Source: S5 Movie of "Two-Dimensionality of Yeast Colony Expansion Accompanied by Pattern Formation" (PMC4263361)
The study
The authors grow colonies of budding yeast (Saccharomyces cerevisiae, Σ1278b background) on agar plates, with or without a functional copy of the adhesin gene FLO11, and measure colony size, shape and surface patterns under different agar and sugar concentrations.

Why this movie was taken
Earlier work in Bacillus subtilis biofilms linked localized cell death to surface patterning, so the authors checked cell death in yeast. The movie shows FLO11 cells early in colony expansion, with 5 µM SYTOX Green nucleic acid stain, which marks dead cells by green fluorescence. Only the FITC (green) channel is shown, in a single panel with black side bars. A separate movie, apparently S4, shows the same cells in bright field (the caption says S3, probably a numbering slip); its medium is YPD with 0.6% agar and 1.0% glucose. The caption refers to the first 72 hours; no clock is visible in the first and last frames. Frame interval and spatial scale are not given.

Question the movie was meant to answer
Is there dead-cell signal during early colony expansion, and if so how much, when and where?

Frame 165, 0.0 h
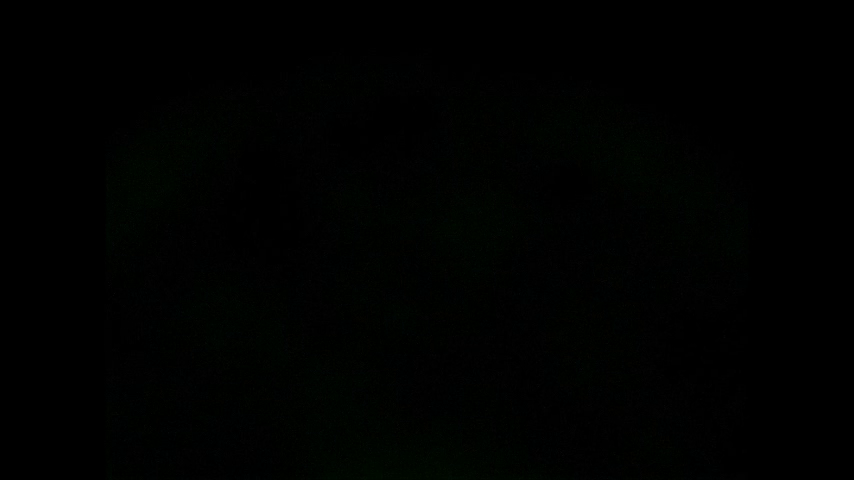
The system is a young yeast colony that is already joined up and spreading on soft, sugar-containing agar. The companion bright-field movie shows that cells scattered over the inoculated spot first budded into separate clumps, which thickened and merged into a nearly continuous layer; 0 h here is therefore not the moment of seeding. In other work, yeast with Flo11, a cell-wall adhesin, build such three-dimensional microcolonies that only later join [PMC7312624]. Growth in a crowded, sticky sheet could build up stress that is relieved by buckling. In *B. subtilis* biofilms, local patches of dead cells focus that kind of stress and help place wrinkles, and the experiment asks whether yeast has any comparable death pattern. SYTOX Green is the readout: an intact plasma membrane keeps it out, but once the membrane fails it enters, binds nucleic acid and fluoresces strongly.

The population shows almost no loss of membrane integrity. There are no bright cells, only a very faint, patchy haze with a curved upper limit that follows the colony edge seen in bright field. The haze tends to be stronger where the bright-field layer is darker and probably thicker, in parts of the rim and most of all in a broad area far behind the margin. It therefore probably reflects cell mass, through autofluorescence or weak dye binding, more than clusters of death. Single living cells cannot be counted in this channel.

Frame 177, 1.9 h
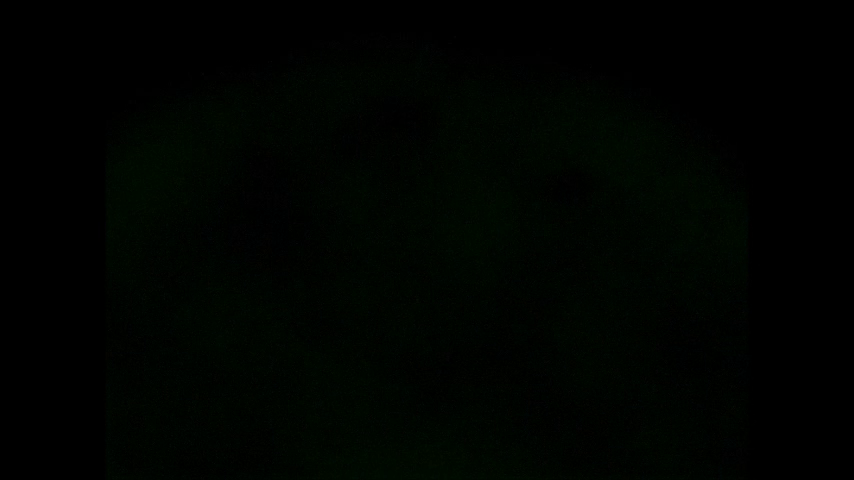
The colony's weak SYTOX-channel glow rises quickly, more than doubling across the cell layer in less than two hours, but there is still no clear sign of membrane failure. A dying cell should stain as a bright point, and localized death should form an intense patch. Instead the glow stays diffuse, rising most along the rim and making the curved boundary easier to see, which supports reading it as the edge of the cell population.

On rich glucose medium budding yeast typically double in about 1.5–2 h, so one possible cause is simply more cells adding autofluorescence or weak dye binding, although a signal this close to the display's black level exaggerates the ratio. Dye accumulating from the agar, or a few dead cells blurred out of focus, could look similar. The boundary also moves slightly outward when judged against the brightness of the layer behind it, so some spreading is probably real.

A few dark patches inside the rim stand out more as their surroundings brighten. The broad one on the left coincides with the last gap in the cell layer in the companion bright-field movie, so it is probably thin. The two compact ones, nearest the leading edge and to its right, lie where bright field shows cells at least about as dense as nearby, so they are not obvious gaps.

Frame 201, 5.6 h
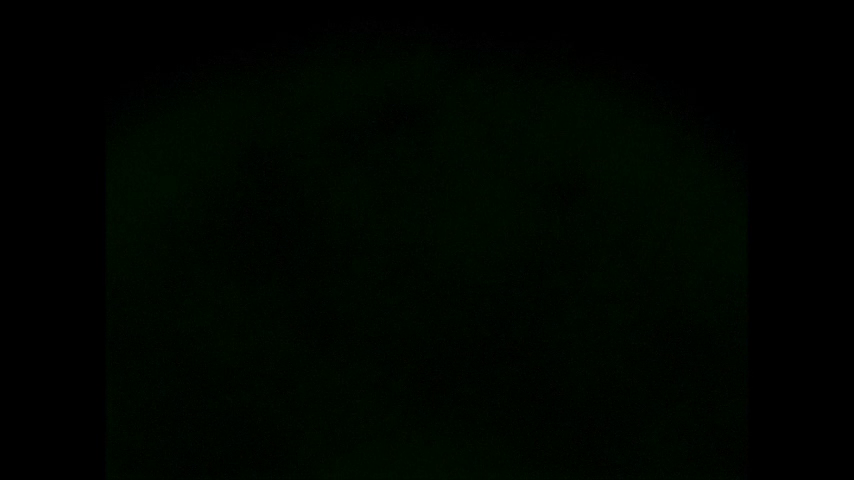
The yeast layer is probably filling its thin interior as cells bud, still without detectable death. The broad dim patch on the left keeps its position but loses much of its contrast, and bright field showed a gap in the cell layer there that cells had just closed, so local division is the likely cause. Zones of death should instead brighten into spots. The two compact dim spots, nearest the leading edge and to its right, also soften but remain clear, each a little over half as bright as its surroundings. Because cells already covered them in bright field, their softening may only reflect the brighter glow around them.

The diffuse glow rises by nearly half across the field, but by only about a fifth at the left rim, although roughly two doublings would fit in this time, so the haze is not a simple count of cells. The edge lies only slightly farther out, suggesting that new cells mostly pack or stack within the existing area. The companion bright-field movie supports this, because the layer grows darker to transmitted light as it closes. No bright SYTOX-positive cells or clusters appear, so there is no sign of a localized death pattern.

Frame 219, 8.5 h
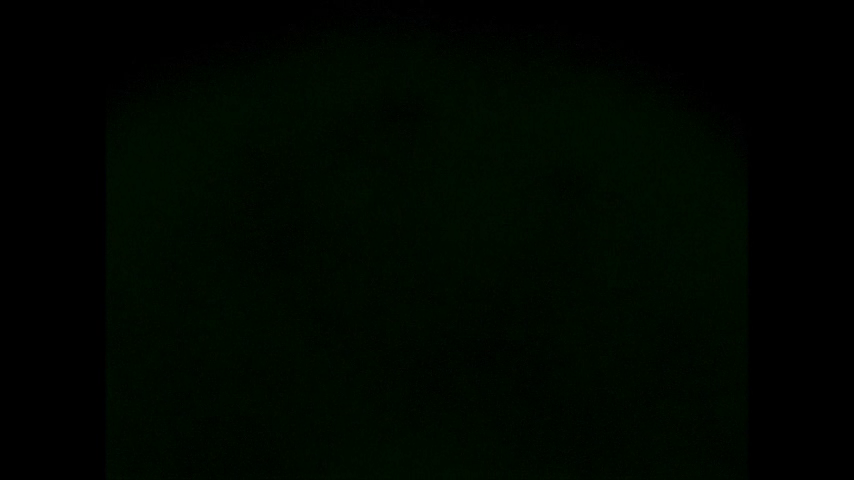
The colony is now expanding outward faster while its interior keeps evening out, and it still shows no localized death. The margin advances more than in the previous four hours, most clearly on the right flank, and also when judged against the brightness behind it. The companion bright-field movie shows the same bare corner being covered, so the spreading is real. Budding cells are probably pushing their neighbours onto fresh agar, where glucose is least depleted; single cells cannot be resolved here to confirm this.

The diffuse glow climbs by more than a third across the field, and less at the rim. Inside the rim the broad left patch fades further into its surroundings, as expected if thin layer is being filled by local growth. The compact spots near the edge and to its right keep their sites and stay detectable, each about two-thirds as bright as the tissue around it. No bright SYTOX-positive points or clusters appear, so both expansion and infilling proceed without detectable membrane failure.

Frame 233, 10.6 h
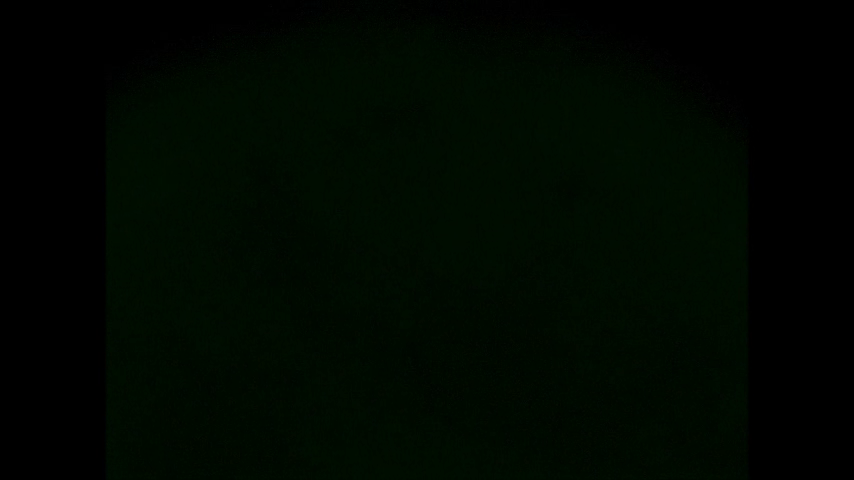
The colony keeps creeping outward while its layer probably thickens, with no sign that cells are dying. The margin moves farther out at the front and along the right flank, in small steps rather than a burst. About one doubling would fit in this time on rich glucose medium, so so small an advance suggests that many daughters are stacking or packing behind the edge. Thickness cannot be measured here, but the companion bright-field movie fits this, because the interior blocks almost all transmitted light by about this stage.

The diffuse glow rises by about a quarter, more in the interior than at the rim, so the contrast between them shrinks. The compact spot nearest the margin loses contrast from about 9.2 h and becomes a faint smudge, and the right spot and the broad left area persist weakly at their old sites. A brighter, thicker layer could mask such areas as well as fill them.

There are no SYTOX-bright points or clusters. Widespread or clustered death is therefore unlikely, but a few dead cells blurred within the layer could be missed at this low signal.

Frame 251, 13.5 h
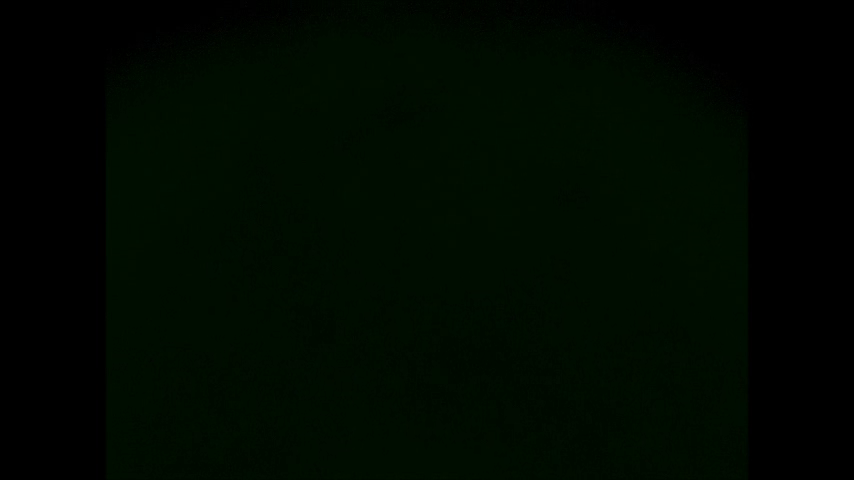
The colony is advancing mainly by adding cells near its margin, still without detectable death. The edge moves out in small, steady steps along the right flank and at the front, where it now nears the limit of view. The dim areas inside the rim do not travel with it, so the strip between them and the edge widens. If they are tied to particular cells or agar, older material is staying put while growth near the edge, where glucose is probably least depleted, carries the front forward. Fixed features of the illumination would also stay still, so this is not proof.

The broad left area is now nearly level with its surroundings, which fits a thin part of the layer being closed. The compact spots nearest the margin and to its right persist weakly, and the one nearest the margin is again distinct around 11–12 h, so they do not follow the same course. The diffuse glow still rises, by about a tenth to a seventh in the interior and more at the advancing front. No SYTOX-bright points or clusters appear at the rim or around these areas, giving no hint of a *B. subtilis*-like death pattern so far.

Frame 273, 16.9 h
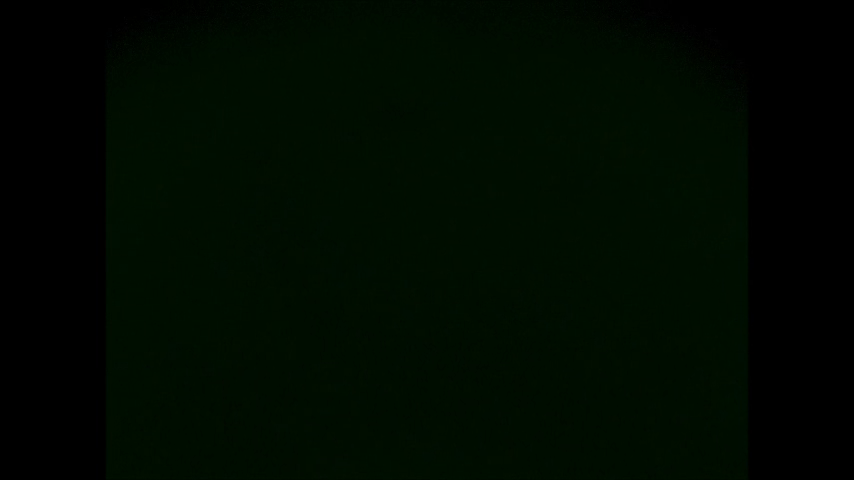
The colony keeps spreading, at least as fast as before, while its interior becomes more even, still without detectable death. The right flank moves outward step by step, leaving only a small corner of bare agar, and the front is now at the limit of view, so further advance there will be hard to follow. Continued budding near the edge probably drives this, with glucose still available.

The broad left area, where bright field had shown the last gap in the cell layer, breaks down to faint traces and reaches the level of its surroundings. This fits a thin area closed by local growth, though scattered light from a thicker layer could help hide it. The compact spots nearest the margin and to its right change little and stay at their old sites as weak smudges, so they need not be gaps at all; a fixed feature of agar or illumination, or a patch of dimmer cells, could explain them.

The interior glow rises slightly but remains diffuse. No SYTOX-bright points or clusters appear in these areas or at the rim, so neither process shows detectable local death.

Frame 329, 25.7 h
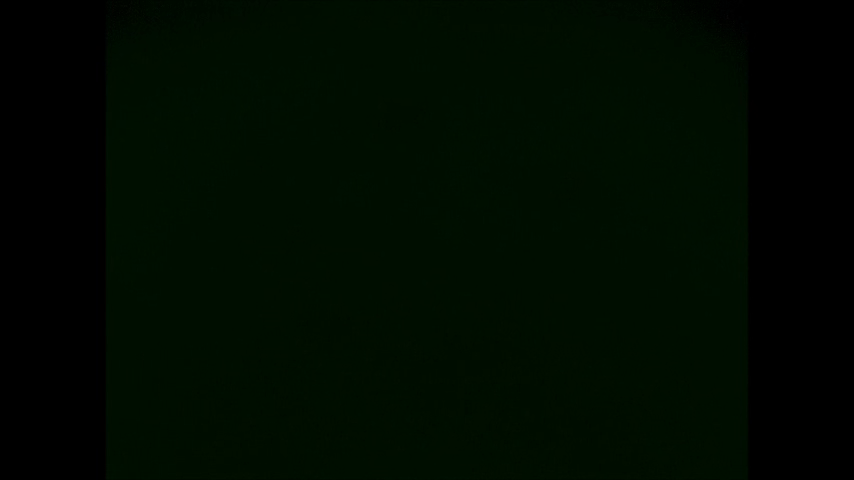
The colony keeps spreading onto fresh agar with no detectable death. The right flank advances gradually, shrinking the bare corner to a sliver, and the opposite shoulder also fills. At full speed, nearly nine hours would allow four or more doublings, yet the advance is modest and the interior glow barely rises. Most interior cells are therefore probably dividing slowly, with growth concentrated at the edge where glucose can still diffuse in from unused agar. Stacking could hide some growth, since this glow is a poor measure of cell number.

The broad left area has merged with its surroundings, so the thin part of the layer that bright field showed there is probably closed. The right compact spot is hardly distinct by about 24 h, and a faint smudge near the original margin remains at its site; neither was a visible gap in bright field, so they say little about infilling.

No SYTOX-bright points or clusters appear. Crowding has thus not caused detectable membrane failure, but the dye cannot distinguish dividing cells from resting ones, and no stained cell is visible to confirm its sensitivity here.

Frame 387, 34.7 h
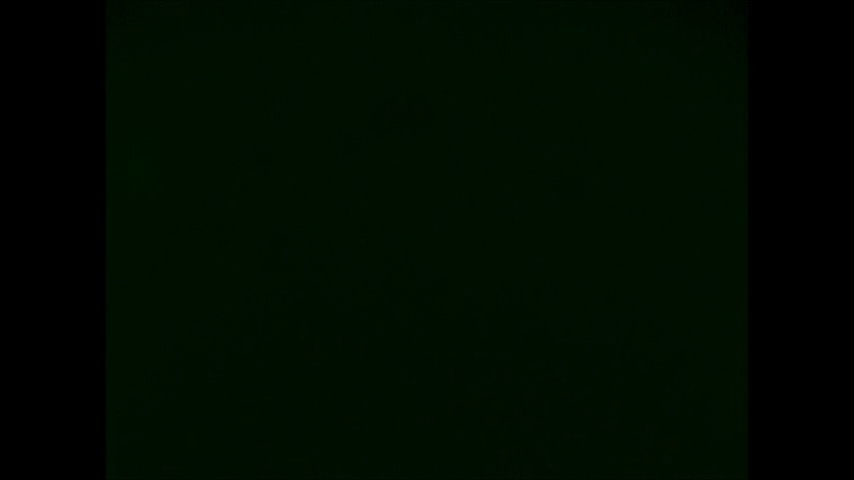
The colony covers the last bare agar in view, still with no convincing sign of dying cells. The remaining dark corner fills from almost nothing to about 60% of the interior glow over these nine hours, so the margin keeps creeping outward, probably fed by glucose from unused agar. Elsewhere the glow barely changes, as expected of a thick layer whose signal no longer tracks cell number.

A small patch on the left flank, well behind the edge, rises slightly above the even haze from about 33 h. Failing membranes would let SYTOX reach nucleic acid and could brighten a local area, but this patch has straight, rectangular limits, is only a few brightness steps above its surroundings and contains no bright core the size of a cell. It is therefore most probably video compression rather than death.

The smudge near the original margin persists and the right spot is just detectable at its old site. No SYTOX-bright points or clusters appear around them, giving no evidence that death is organised there.

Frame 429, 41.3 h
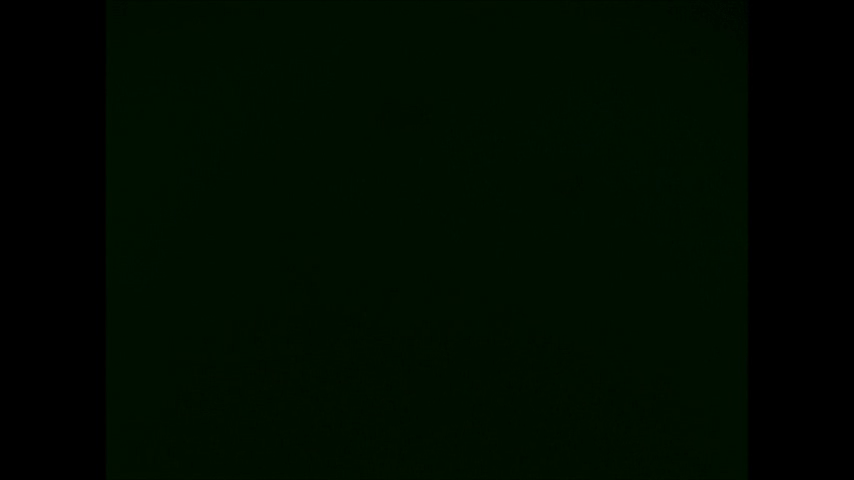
The colony shows no cell death in this interval. The blocky patch on the left flank disappears within about 40 minutes after 34.7 h, when brightness resets over much of the picture, which confirms that it was not a group of stained cells. Yeast whose membranes are only briefly opened can reseal [PMC10310692], so a short signal alone would not rule out injury, but its rectangular shape and sudden loss do.

The diffuse glow falls slightly in the older interior, most clearly far behind the margin, the opposite of what spreading membrane failure should produce. Bleaching, dye depletion, or a thickening layer shifting out of focus could explain this; it need not mean fewer cells. The smudge near the original margin persists at its site. The last dark corner stops filling in after about 35 h and gains little more, so continued spreading cannot be confirmed here.

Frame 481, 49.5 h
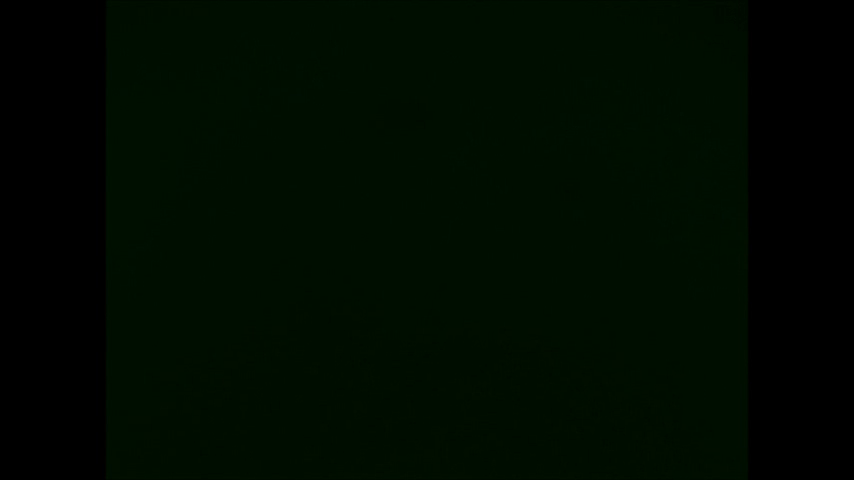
The colony has reached a quiet stage in this channel: eight more hours of crowding bring no detectable membrane failure. No SYTOX-bright points or clusters appear anywhere, and the average glow is unchanged. The older interior far behind the margin stays slightly dimmer than the rest, with only small shifts in its blurred upper limit, so the earlier fall in glow has largely levelled off rather than reversed.

Cells there have probably used much of their local glucose and slowed or switched to respiring ethanol, as yeast do in other dense cultures. Such cells keep intact membranes and exclude SYTOX, so starvation without death would look like this, but the movie cannot show their metabolism. The smudge near the original margin remains at its site, and the last dark corner changes too little to show whether the edge is still advancing.

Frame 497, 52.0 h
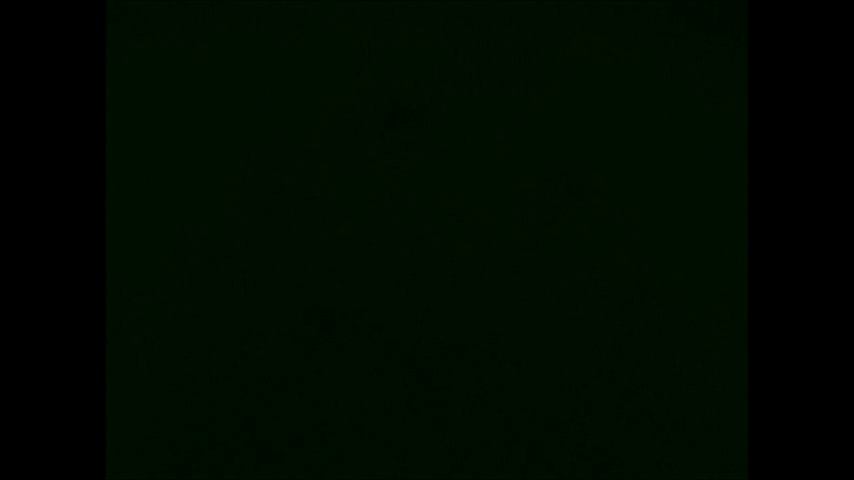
The colony shows no cell death over these 2.5 hours. Its diffuse glow falls faintly, by one brightness step or less, over nearly the whole field, the left flank losing as much as the central interior. Spreading membrane failure should raise SYTOX signal, and no bright points or clusters appear. Dye bleaching or depletion, or a thickening colony shifting out of focus, could explain the loss. A drop this small, widespread and close to the display's smallest step need not reflect any change in the cells.

As the glow falls, the compact spots regain contrast at their old sites: the smudge near the original margin is clearer and the right one is again visible, with a trace of a small one on the left. Features that return with slight dimming are poor signs of cells filling or leaving a site. The broad left area, thin early on, does not reopen. The last dark corner also looks slightly darker, but a yeast colony, whose cells cannot crawl, is unlikely to have retreated, so this too is probably lower signal.

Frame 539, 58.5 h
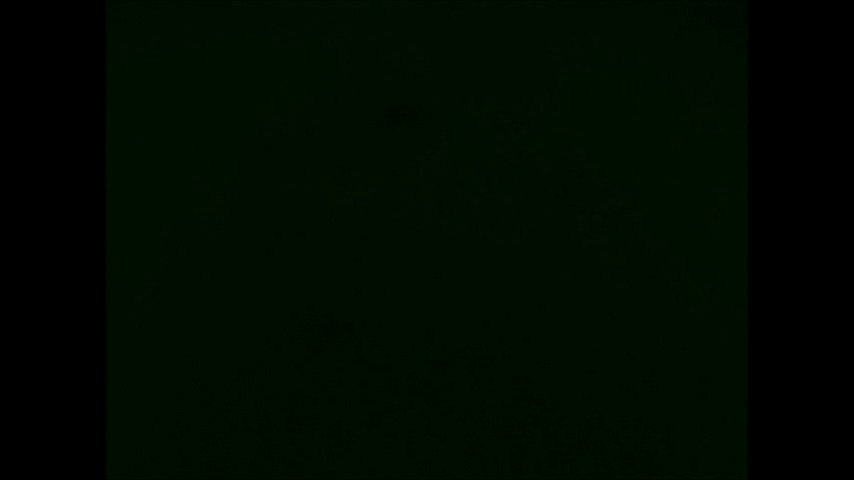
The colony remains free of detectable cell death, and nothing in this interval clearly marks a new stage of growth. The older interior far behind the margin dims a little between about 53 and 56 h, then seems to even out by 58.5 h, while the flanks keep slightly more glow. The apparent recovery is less than one brightness step and is confined to the deep interior, while the rest stays level, so it is within what video compression can produce and need not mean that signal returned to the cells. A slow loss through bleaching or dye depletion therefore remains possible.

The smudge near the original margin stays at its site and deepens slightly, the small left spot is just traceable, and the right one loses its outline for a time. These compact spots vary with overall brightness, so they are poor evidence of cells filling gaps. No SYTOX-bright points or clusters appear. Most cells have probably kept intact membranes, whether dividing or resting, although a few deeply buried dead cells could escape detection.

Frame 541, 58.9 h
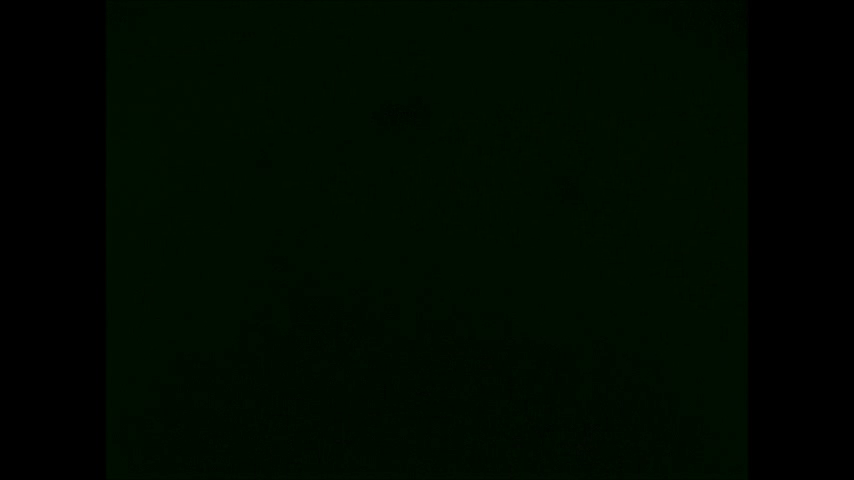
The colony shows no cell death and no identifiable growth step in these roughly 20 minutes. The older interior far behind the margin drops in glow abruptly, while the flanks dim much less. That is only a fraction of a yeast doubling time, so division or thickening could hardly cause so sudden a change, and failing membranes would raise SYTOX signal rather than lower it. The drop is sharp, with blocky limits, and much of the picture is redrawn at once, so video compression probably sets its timing. The fall itself is about two brightness steps in the deep interior and could be an accumulated slow loss shown all at once; one step cannot tell.

The smudge near the original margin looks broader, and the right dim spot and last dark corner are again easier to see, as expected when overall signal falls. No SYTOX-bright points or clusters appear, so most cells have probably kept intact membranes, though rare buried deaths remain possible.

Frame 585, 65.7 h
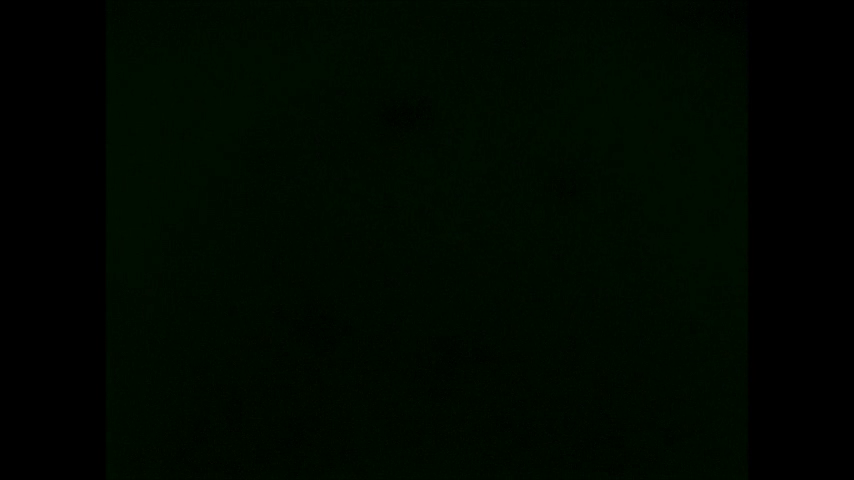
The colony loses its diffuse glow gradually over nearly seven hours, still with no sign of dying cells. The dimmer zone spreads from the older interior toward the margin, most noticeably after about 61 h, until mainly the flanks and outer shoulders keep close to the earlier level. The interior loses about a quarter of its glow, the flanks less than a tenth. Spreading membrane failure should do the opposite, because each leaky cell would bind SYTOX and brighten, and no bright points or clusters appear.

The decline is one-way and lasts for hours, so it is probably a real loss of signal even if compression makes it look stepped. Bleaching or dye depletion fits. A thickening colony could also block light from the medium, or crowded, oxygen-poor cells could hold less of the oxidized flavin that probably contributes to yeast autofluorescence in this channel; the movie cannot separate these.

The smudge near the original margin stays in place but looks darker, and the right dim spot and the last dark corner also persist. This is no evidence of local death.

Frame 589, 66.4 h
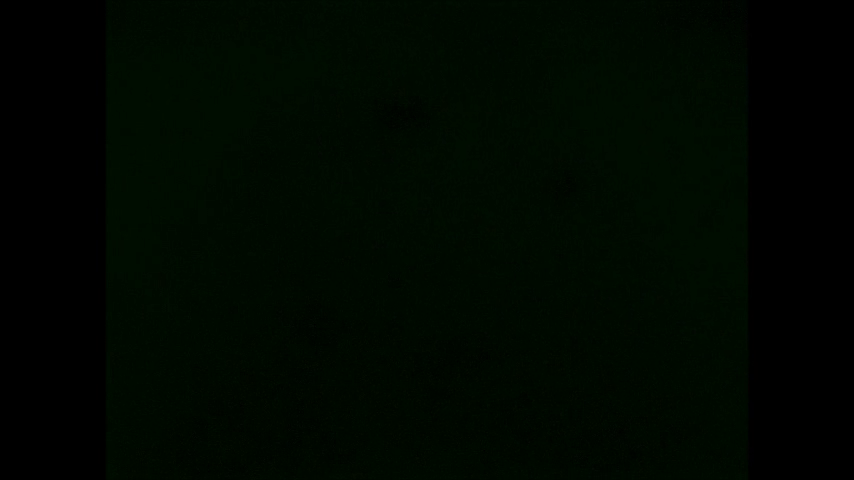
The colony does not visibly change over these 40 minutes or so, and it still shows no dying cells. The interval is less than half of even the fastest yeast doubling time, and cells this late in a crowded colony are probably dividing more slowly, so little growth is expected.

The flanks keep slightly more glow than the older interior, and their patchy limits only flicker from moment to moment. The slow loss of signal I described at 65.7 h neither clearly continues nor reverses, so this interval cannot help separate bleaching, dye depletion and colony thickening. The smudge near the original margin and the right dim area stay at their sites, with contrast that varies no more than the flicker.

No SYTOX-bright points or clusters appear in or around these areas. Membrane failure, which can stain a yeast cell within minutes, has therefore not begun at any detectable level here, though rare buried deaths could still be missed.

